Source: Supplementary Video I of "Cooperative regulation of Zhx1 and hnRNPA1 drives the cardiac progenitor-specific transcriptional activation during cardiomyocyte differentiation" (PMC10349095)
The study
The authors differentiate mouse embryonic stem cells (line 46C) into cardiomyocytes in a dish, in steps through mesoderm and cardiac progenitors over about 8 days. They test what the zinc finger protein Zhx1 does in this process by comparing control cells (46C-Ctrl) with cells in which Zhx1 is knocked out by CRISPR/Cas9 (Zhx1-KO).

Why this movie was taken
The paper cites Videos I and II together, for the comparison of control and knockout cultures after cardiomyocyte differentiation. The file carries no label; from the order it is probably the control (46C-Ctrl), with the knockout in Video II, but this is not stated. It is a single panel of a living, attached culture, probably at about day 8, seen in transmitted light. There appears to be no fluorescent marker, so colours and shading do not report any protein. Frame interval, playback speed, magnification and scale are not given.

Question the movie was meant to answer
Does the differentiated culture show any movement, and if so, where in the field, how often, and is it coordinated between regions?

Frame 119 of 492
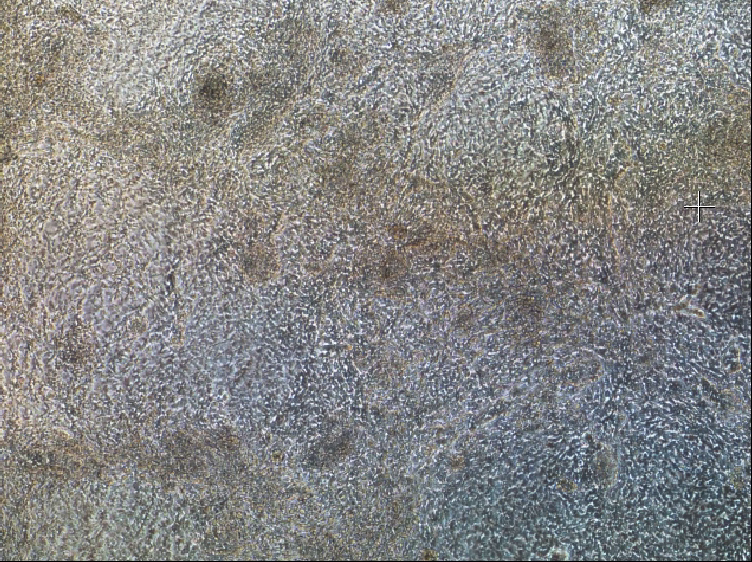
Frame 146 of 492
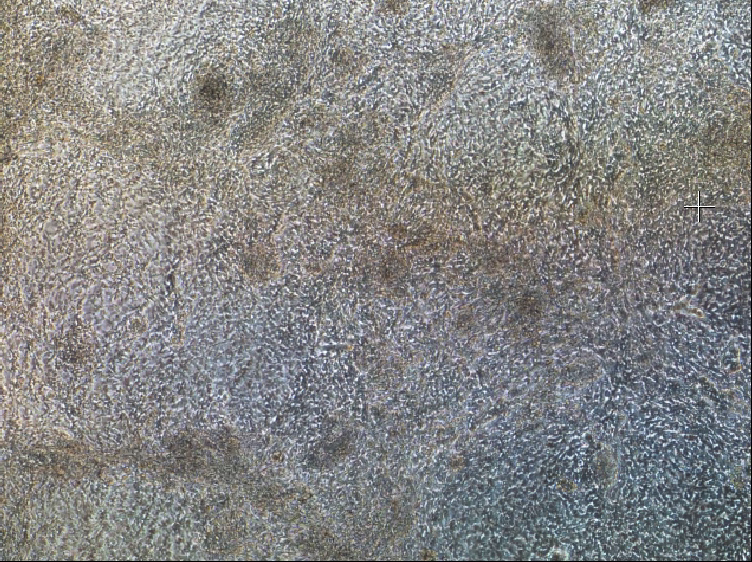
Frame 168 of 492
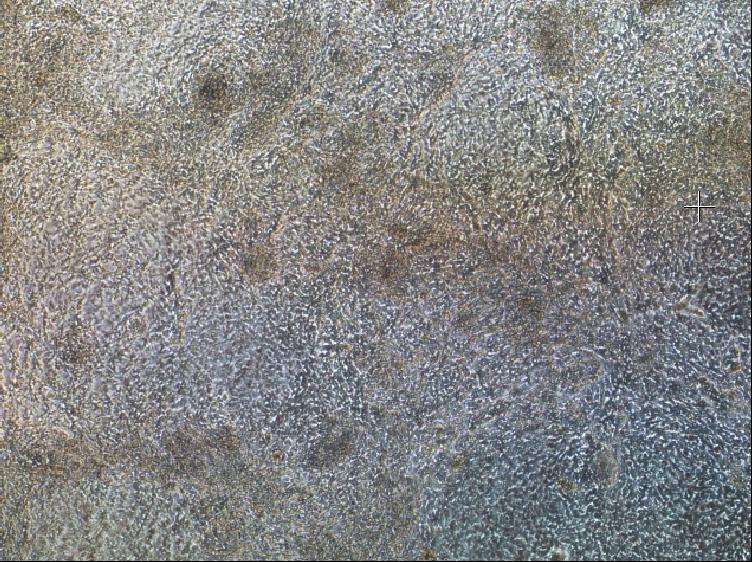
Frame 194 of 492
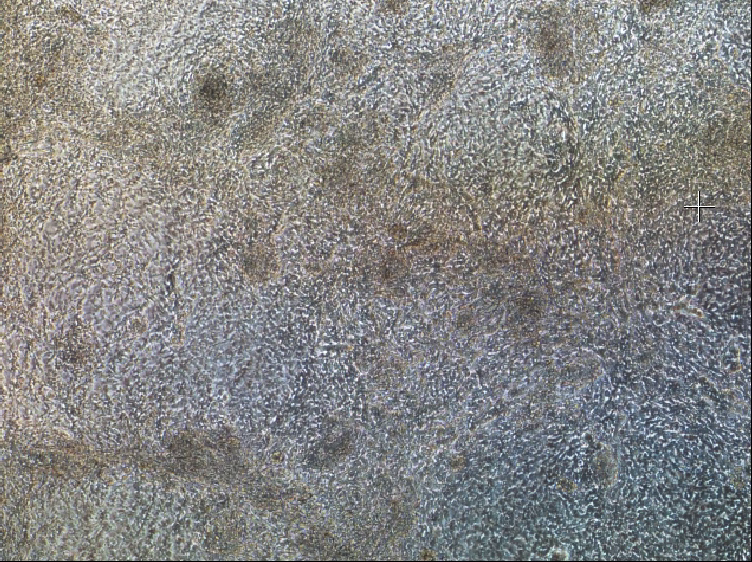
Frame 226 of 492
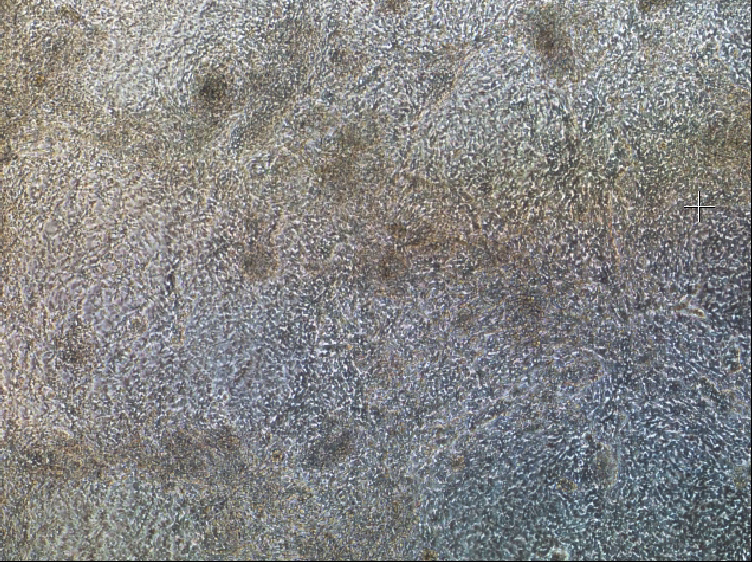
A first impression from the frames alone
The top-edge muscle drops one beat after an early right-edge contraction. Seen: the top edge follows the right edge by about 7 to 14 frames in every complete round but one. The right edge contracts at 169, about 41 frames after its last onset. The top edge does not shorten, and next contracts at 217, about 75 frames after its onset at 142. Known from other work: an early impulse reaching cardiac muscle that is still refractory, or a thin bridge with low safety factor, can fail to conduct. Inference: intermittent block lies between two otherwise linked islands. Weak point: the right edge later has a similarly short cycle (39 frames, to 208) that does conduct, but by then the top edge had rested longer. That fits refractoriness of the follower better than a simple rate limit. A contraction too weak to thicken the patch is also possible.

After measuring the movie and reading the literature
Heart-cell patch skips one neighbour's beat
In a dish of mouse stem-cell-derived heart muscle, one patch that contracted just after its neighbour in nine of ten scorable beats missed one beat completely, at one of its shortest rests, but why it did so cannot be settled from the film.

The culture is a net of contracting strands around quiet islands, and the strands do not beat as one sheet. The top-edge patch contracts 8.5-13.5 frames after the right-edge strand in 9 of 10 scorable beats. In the tenth, at frame 170, the right edge contracts fully and the patch does not: its signal changes by -0.001, against +0.036 to +0.052 otherwise. It next contracts at about 218, close to two right-edge cycles after its last beat. Camera updates are regular through the gap. The observation is confirmed.

The cause is not shown. Nothing here records voltage or calcium, and nothing was paced. The best inference is that one impulse failed to reach the patch across a weak link, either from the right edge or from a source beyond the frame that feeds both. Incomplete recovery of the patch is a reasonable cause: the next right-edge cycle was just as short, yet passed after the patch had rested 66 frames. But the sharper test fails to settle it. Timed one way, the failed beat has the shortest rest of 10 (29.5 against 30.2 frames); timed from the first rise it ties with a conducted beat at most thresholds, and timed from the nearest limb it is second. These differences are below the 4-5 frame camera interval. Lag neither grows before the failure nor shortens after the long rest.

Video V holds a similar single miss. A southern patch follows the eastern one in 10 of 11 beats and misses once. That miss has the shortest rest of 10 for three neighbouring choices of driver, but four other choices give several misses, so this support depends on a choice made afterwards. Video III shows a sheet beating together with no miss seen in 8 plotted blocks; Videos II and IV cannot test it.

The first reader missed the setting. The right edge beat with the central network at first, then moved from 33 to 17 frames after the preceding tear-strand beat and held at 16 to 11. The miss falls within that slip. Because all regions share a rhythm afterwards, intervals alone do not name the driver: the tear strand correlates better (0.96 against 0.88 over five intervals). The tear beat with no top-edge beat, and the steadier right-edge lag, favour the right edge.

The paper mentions no rhythm or regional timing in the text searched, the four figures viewed or the two supplements read. Intermittent block across a narrow link is known in paced human stem-cell cardiac sheets (PMC6610482). This is an ordinary example, new only in being spontaneous. Stepwise pacing with calcium imaging would test the mechanism.

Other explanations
1. Top edge driven by or locked to the tear strand, about 12%. For: it rose within 2.5 frames of the tear in the first 4 beats; after the miss its 5 intervals match the preceding tear intervals better (r = 0.96) than those of the right edge (0.88). Against: the tear beat at 190 has no top-edge beat, and the tear-to-top delay shifts from 43-48 to 30-22 frames while right-to-top stays 8.5-13.5.

2. Top edge is its own, weakly entrained pacemaker that paused, about 12%. For: the left arm of this field beats on its own irregular schedule. Against: a free oscillator holds all 5 later lags within 9-14 frames in only 1.2% of simulations.

3. Excitation without contraction, or a beat under 5%, about 8%. Not testable without calcium.

4. Mechanical triggering by stretch, about 3%. The patch's right margin was pulled about 0.6 px at frames 178-186 of the missed beat, so that pull alone does not trigger it.

5. Dropped pictures or focus change: excluded by regular updates and full beats elsewhere.

Within the main explanation, a random or source-sink failure of the link unrelated to rest cannot be separated from refractoriness, nor can a shared source beyond the frame edge.

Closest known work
Nearest: PMC6610482 (opened). Atrial-like human iPSC cardiomyocyte sheets with a narrow isthmus show delay, intermittent regional block and 2:1 block as pacing is raised. Same: intermittent failure across a constraint in stem-cell cardiac muscle. What is left as new: only a spontaneous, unpaced example in an unpatterned mouse culture, seen as motion.

PMC4585316 (opened): mouse embryonic stem cell-derived cardiomyocyte strands conduct slowly with low coupling, which makes a weak link plausible; but the authors saw no conduction block there.

PMC12900431 (opened): driven human iPSC-cardiomyocyte spheroids show phase resetting and N:M entrainment. Similar logic; differs in being driven.

PMC4710702 (opened): regional calcium synchrony in iPSC clusters; passages read describe no single missed beat. PMC8178324 (abstract only): synchronised intervals in clusters.

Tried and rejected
Dropped pictures: rejected. Hidden weak contraction above 5%: not found, while the same measure finds all 10 top-edge beats. Wenckebach lag growth: hinted by raw times (12, 12, 14), absent in refined times. Simple driver-rate limit: rejected, a 36.6-frame cycle conducts. Tear strand as 1:1 driver: rejected by its beat at 190. 'Shortest rest in both movies': withdrawn as a firm claim; method-dependent in the main movie and driver-dependent in Video V. Left arm's 72-frame interval: not counted, as its beats are irregular throughout.

